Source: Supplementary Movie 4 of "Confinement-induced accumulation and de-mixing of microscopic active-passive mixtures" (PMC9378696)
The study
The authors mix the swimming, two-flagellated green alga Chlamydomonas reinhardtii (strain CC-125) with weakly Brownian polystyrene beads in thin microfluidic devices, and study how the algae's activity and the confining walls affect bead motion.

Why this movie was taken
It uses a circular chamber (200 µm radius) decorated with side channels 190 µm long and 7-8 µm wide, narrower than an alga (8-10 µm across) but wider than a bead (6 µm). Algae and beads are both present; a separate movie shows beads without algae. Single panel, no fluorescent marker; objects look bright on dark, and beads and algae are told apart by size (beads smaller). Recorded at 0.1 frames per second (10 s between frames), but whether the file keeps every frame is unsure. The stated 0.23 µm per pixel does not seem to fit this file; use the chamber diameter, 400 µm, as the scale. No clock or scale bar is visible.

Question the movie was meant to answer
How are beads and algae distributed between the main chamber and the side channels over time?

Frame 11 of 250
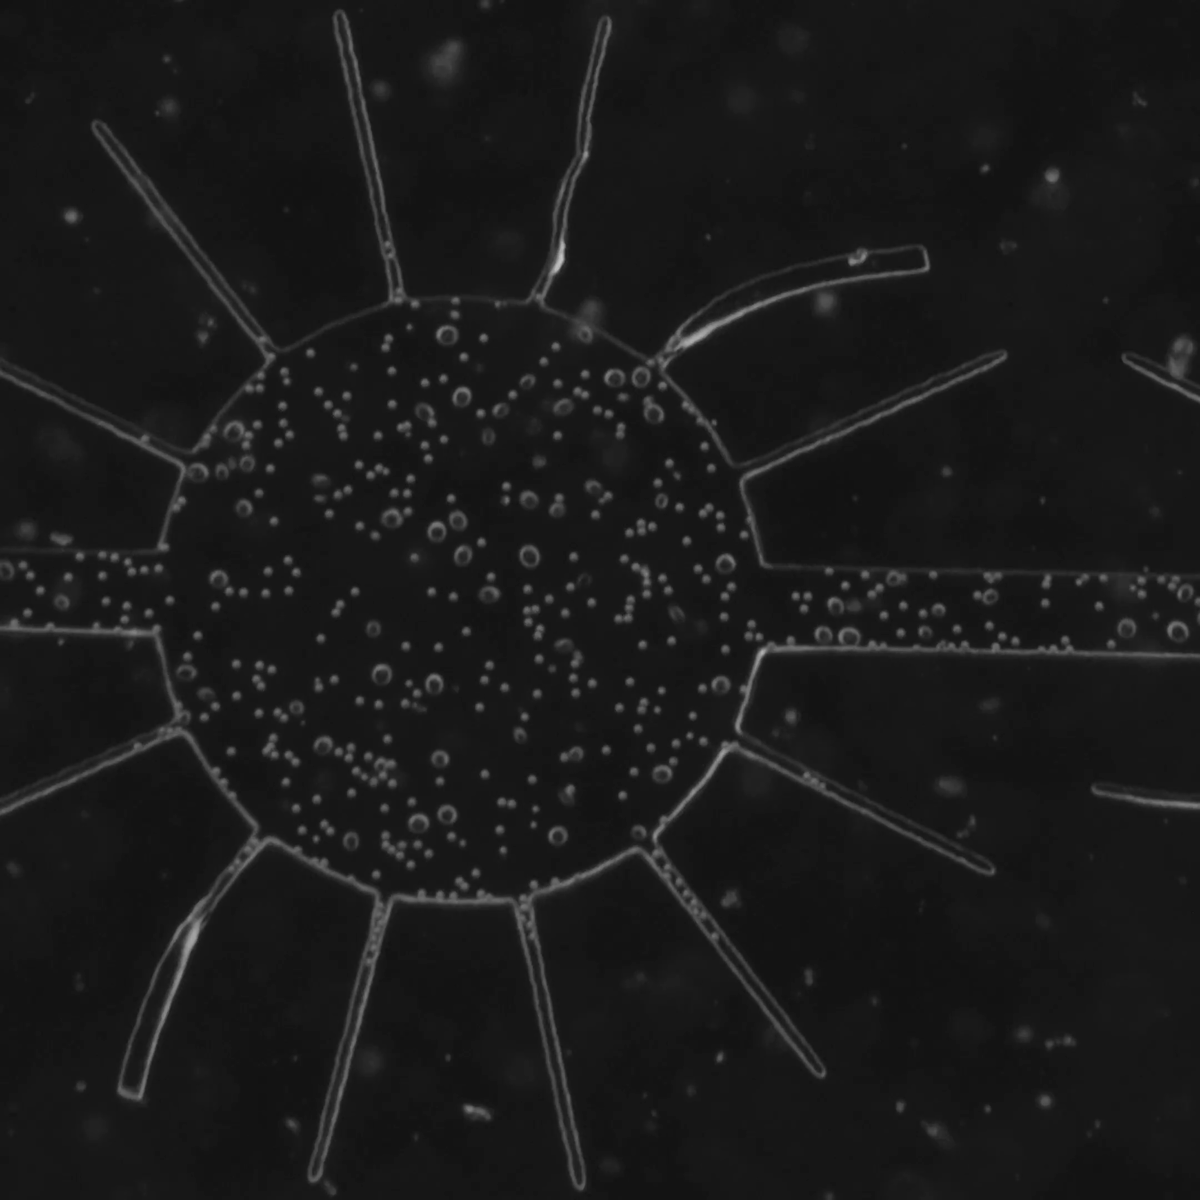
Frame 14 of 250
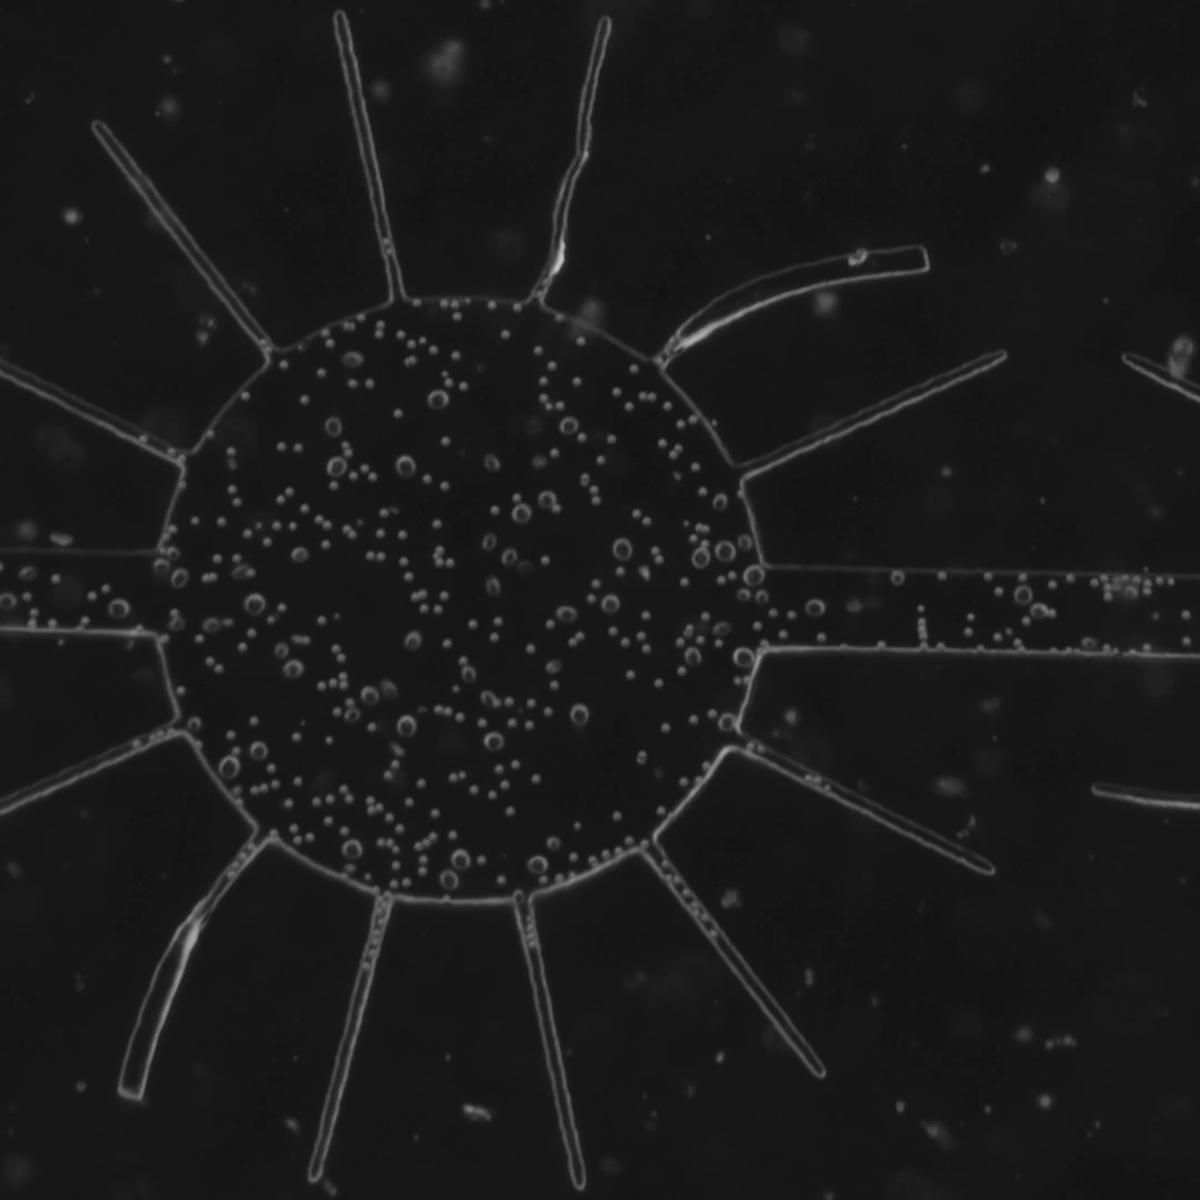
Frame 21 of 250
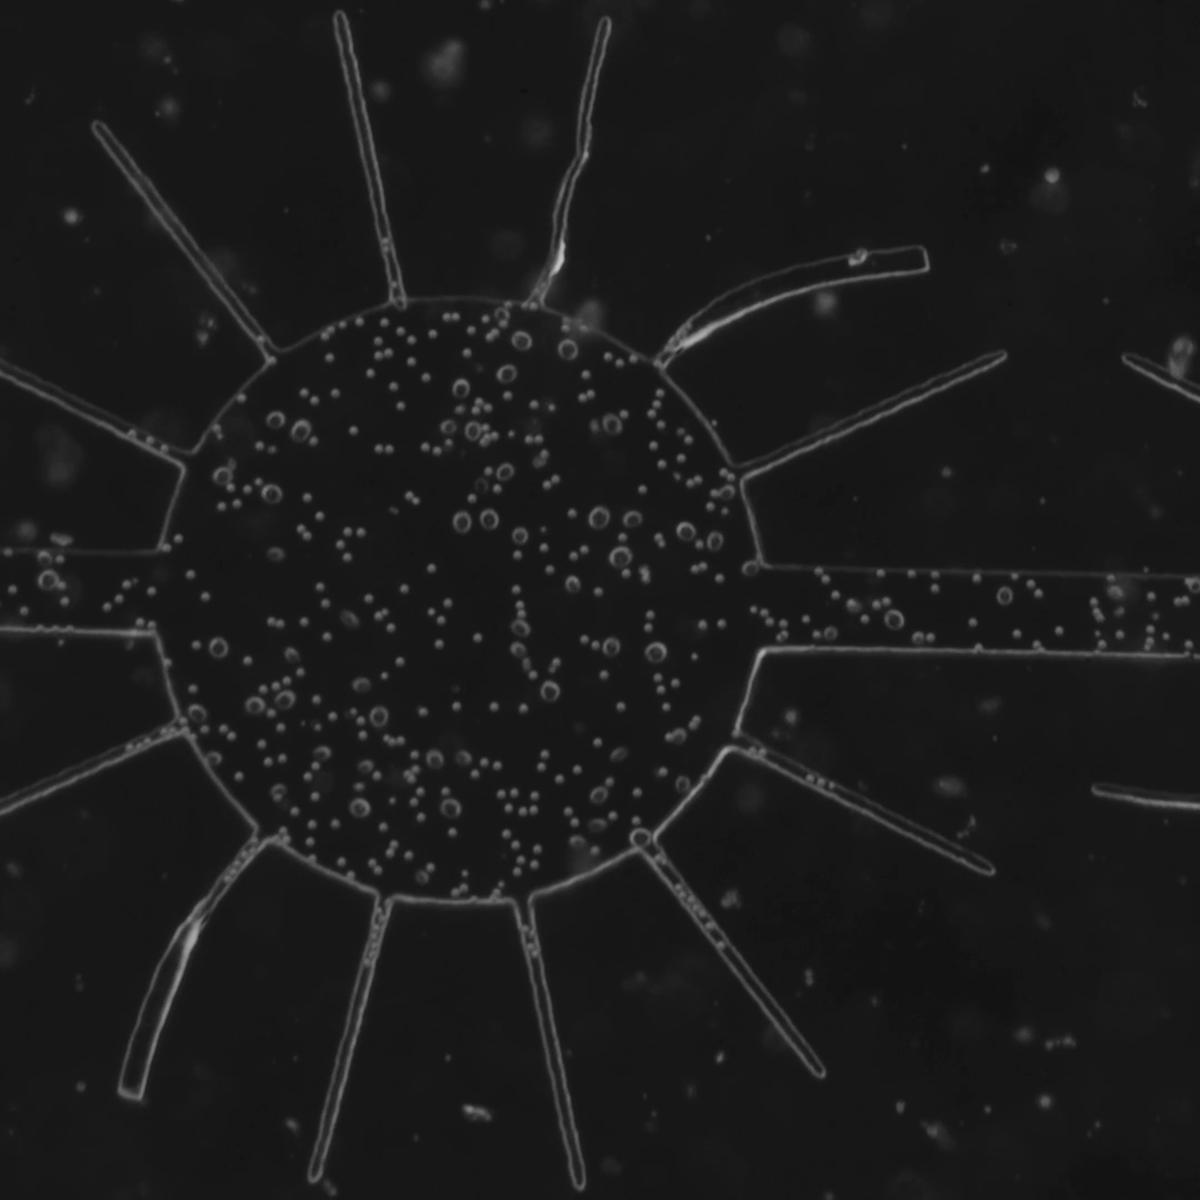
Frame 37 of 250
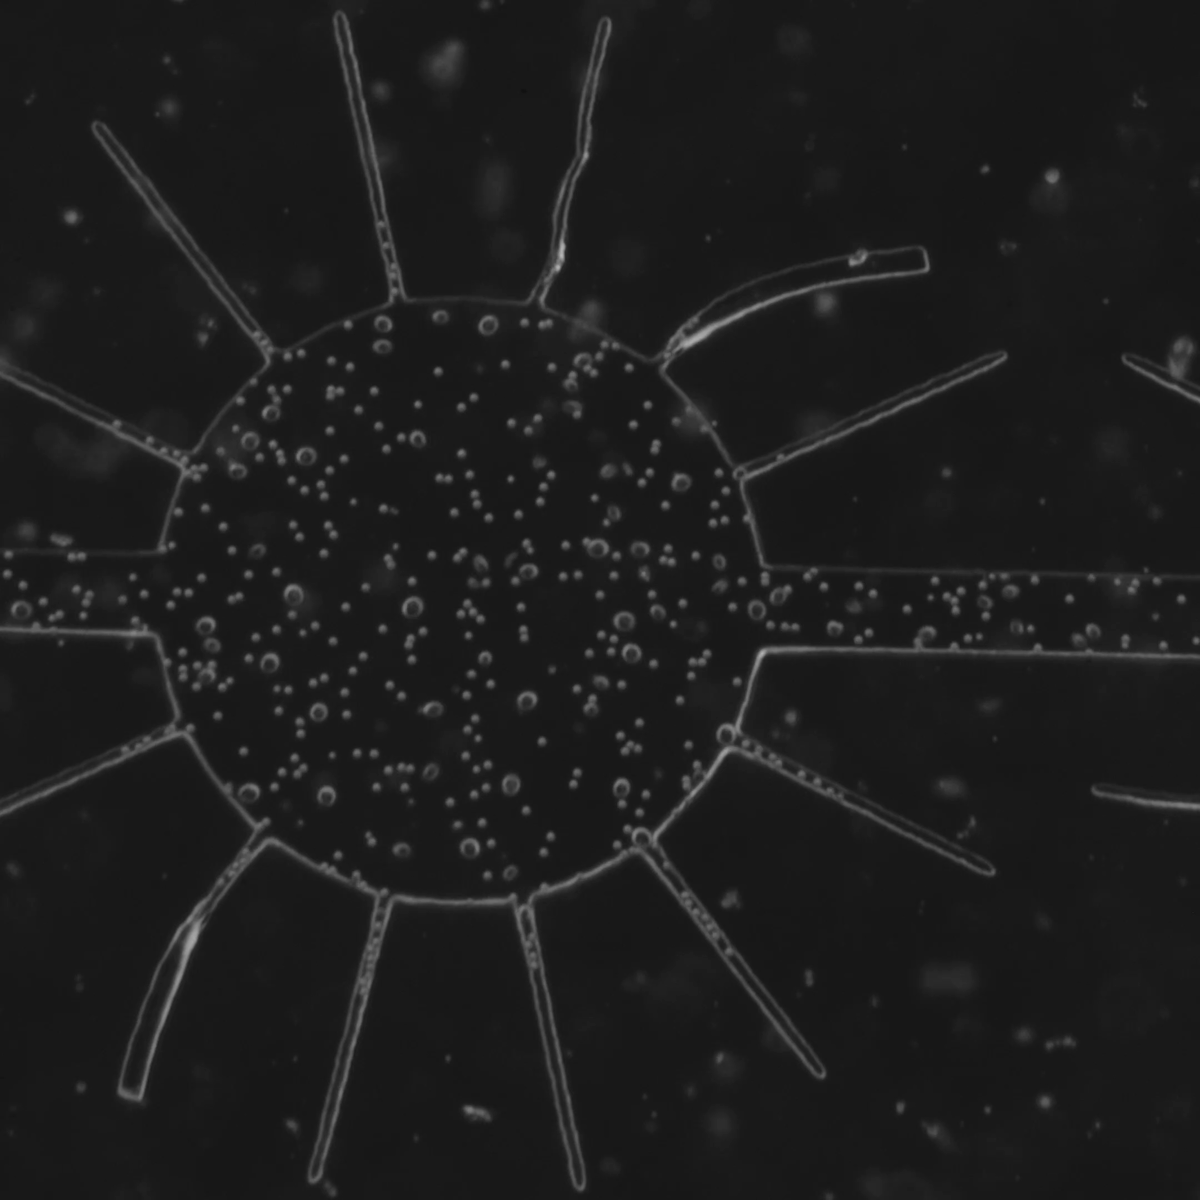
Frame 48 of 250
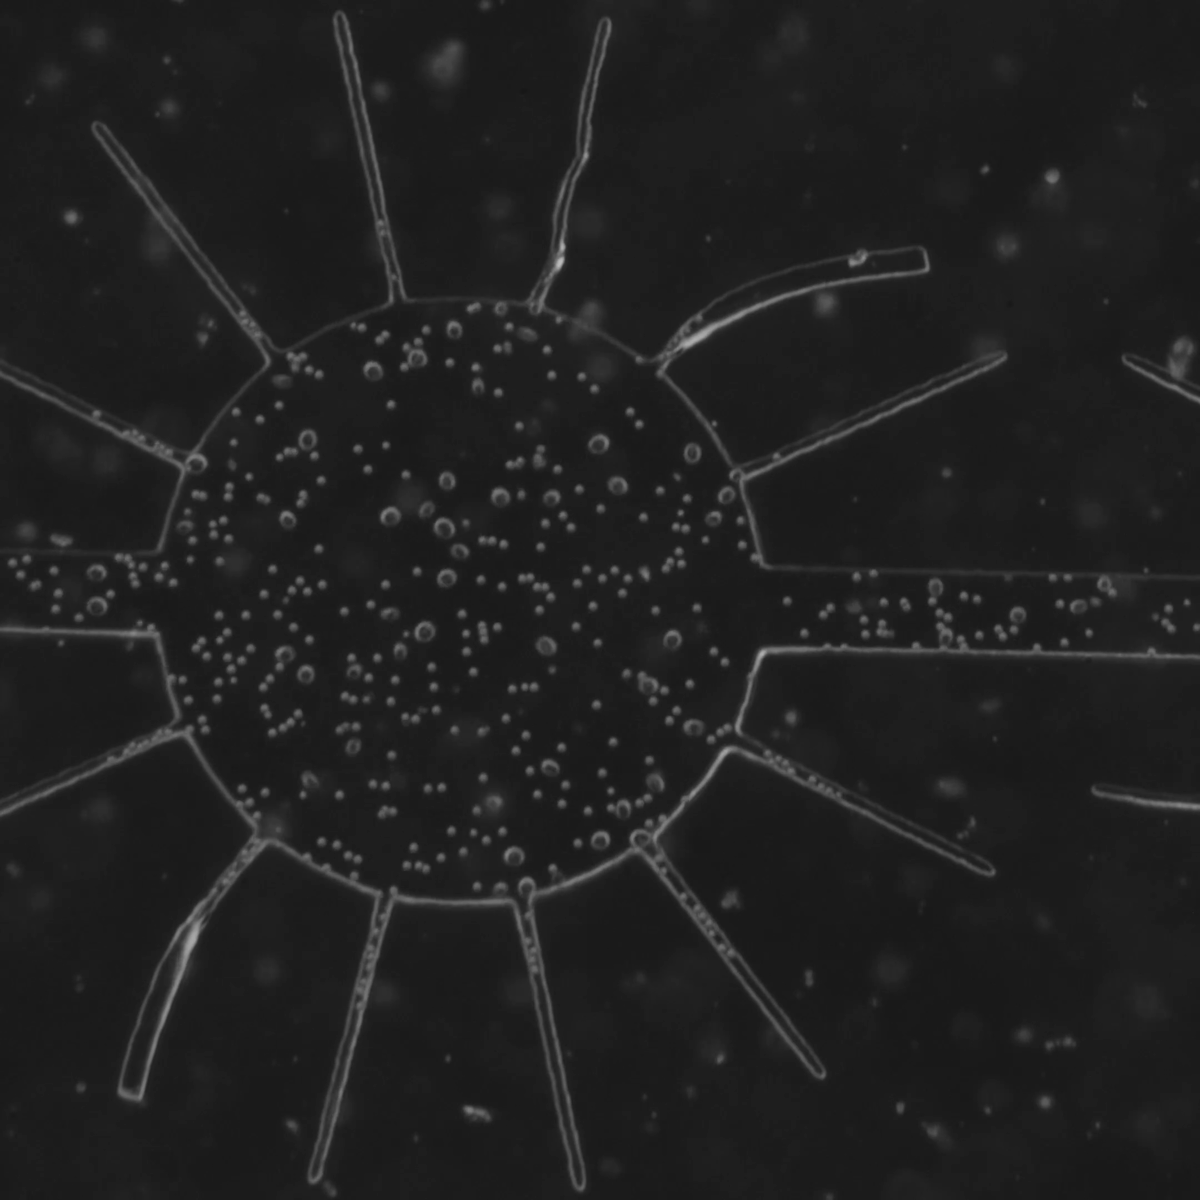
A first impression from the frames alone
Lead beads move inward with open channel behind them. Seen, per the tracked positions in the notes: lead beads advanced about 40 µm and 30 µm in small steps, with gaps of up to about 25 µm to the next bead. Known: a confined 6 µm bead with jitter of about 1.2 µm per 10 s should wander only several micrometres over such intervals, in either direction. Inference: beads already inside feel a one-way influence, such as algal pumping at mouths, permeation through the walls, or collective pressure from a crowded file. Contact pushing alone is not enough.

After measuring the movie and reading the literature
Two front beads crept inward across gaps
In 2 of 8 narrow dead-end channels beside a chamber of swimming algae, the foremost plastic bead crept 30-40 micrometres inward although a visible gap separated it from the beads behind, but the other channels do not show this clearly and the cause is unknown.

Algae in a round chamber fill narrow dead-end side channels with beads that the algae cannot follow. The source paper explains entry by algal pushing and treats motion inside as passive. The first reader saw two lead beads advance with open channel behind them and inferred a one-way influence.

Two limits come first. No file holds gapped beads without algae, so the cause cannot be tested. And a general inward bias did not survive a strict test: with the two flagged windows left out, lead beads at gaps of at least 12 um moved +0.08 um per frame before frame 150 (18 of 30 blocks inward, p=0.45). A looser gap rule had given p=0.008, so that result rests on how faint followers are detected.

The two runs themselves are real. In the upper-left channel the lead bead went from 31 to 72 um between frames 11 and 53, with 27 forward and 6 backward steps and a median gap of 22 um. In the lower-right channel it went from 110 to 143 um over frames 112-148, with 23 and 5, median gap 18 um. The gaps are plain by eye. Under the strict rule both still drift inward, 7 of 7 blocks, although picking the windows by eye flatters this number. A model of hard beads with a mouth that always refills reaches at most 20 um in such a span, even with the larger jitter of the lower-right run. Contact pushing plus unbiased jitter is therefore unlikely to explain these two runs. Both begin near contact, so crowding may start them.

Nothing identifies what carries the bead on. A parked alga at the mouth makes no difference (+0.36 against +0.38 um per frame); brief visits are invisible. Wall permeation or a steady solute gradient should act in all channels, and is seen in 2 of 8. The upper-left channel even turns slightly outward later (-0.30), and drift is about zero after frame 150. A small shared motion across gaps (r=0.18) hints at local fluid coupling, no more. The two channels point in opposite directions, so one tilt cannot explain both.

The stated 10 s per frame is doubtful; filling kinetics suggest about 37 s or more if this is the plotted experiment. The step tests do not depend on it.

Fig 4 and Supplementary sections 6-7 give counts and entry rates, not bead motion inside channels. I found no report of these runs; related mechanisms are known. What is left as new is small: two runs, cause open. Tracers with live, then stopped, algae would decide.

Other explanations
1. Contact pushing plus unbiased jitter. For: runs start near contact; drift is also large at small gaps; outside the windows gapped steps fit no drift. Against: null maximum 20 um versus 32 and 40 um. About 0.25 for the two windows; favoured elsewhere.
2. Water permeating through PDMS walls. For: my estimate with an assumed 1 nm/s wall flux gives about 0.03 um/s; the drift fades in time; PMC9933534 soaks chips to reduce permeation. Against: chips sealed with Vaseline; it should act in all channels, seen in 2 of 8; loose-rule drift does not fall toward the tip (0.27, 0.21, 0.48, 0.62 um/frame); lead outran the second bead; no filling in Movie 5. The Movie 5 wall-ward motion (+0.0085 +/- 0.0063 um per 12 s) alone cannot exclude it. About 0.1.
3. Pumping by algae at the mouth. Against: loose-rule drift equal with a parked alga (+0.36 +/- 0.19, n=35) and without (+0.38 +/- 0.08, n=224). Brief visits between frames cannot be seen. About 0.2.
4. Solute-gradient drift. For: known in dead-end channels. Against: no gradient measured, should act in all channels. About 0.1.
5. Local or transient flow from chip deformation or uneven wall interaction: untested, about 0.2.
6. Stage drift, swapped or missed beads. Against: no whole-pixel shift through frame 141 and gaps visible by eye. About 0.05. Remaining probability: combinations or unlisted causes.

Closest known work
Nearest: PMC9378696 (source, opened): same movie and filling by algae; treats motion inside the channels as passive and does not follow beads there. Left as new: 2 gapped lead-bead runs that exceed a contact-only null.
PMC10344923 (opened by keyword): an edge in bacterial activity drives passive beads that are in the bath; here swimmers cannot enter the channel.
PMC4992151 (opened by keyword): Chlamydomonas moves beads by rare close entrainment, and Brownian motion dominates when algae are more than about 25 um away; the two runs here lie 31-143 um from the mouth.
PMC9933534 (opened by keyword): solute-driven particle motion in dead-end PDMS channels, with no swimmers.
PMC9686125 (not opened, abstract): colloids gathered in grooves by salt gradients.

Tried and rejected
General inward bias in all channels: rejected as unproven once the two windows are left out under the strict gap rule (p=0.45); the looser rule's p=0.008 was not robust. Parked alga at the mouth: no difference. Decline with depth: not seen. Persistent runs: step autocorrelation 0.01-0.05. Chamber bead count failed because the large-object detector fired on beads, not used. First lead linking jumped between beads, replaced by guided linking, whose hand-set guides may favour the visible path slightly. Movie 5 holds no channel beads to test.

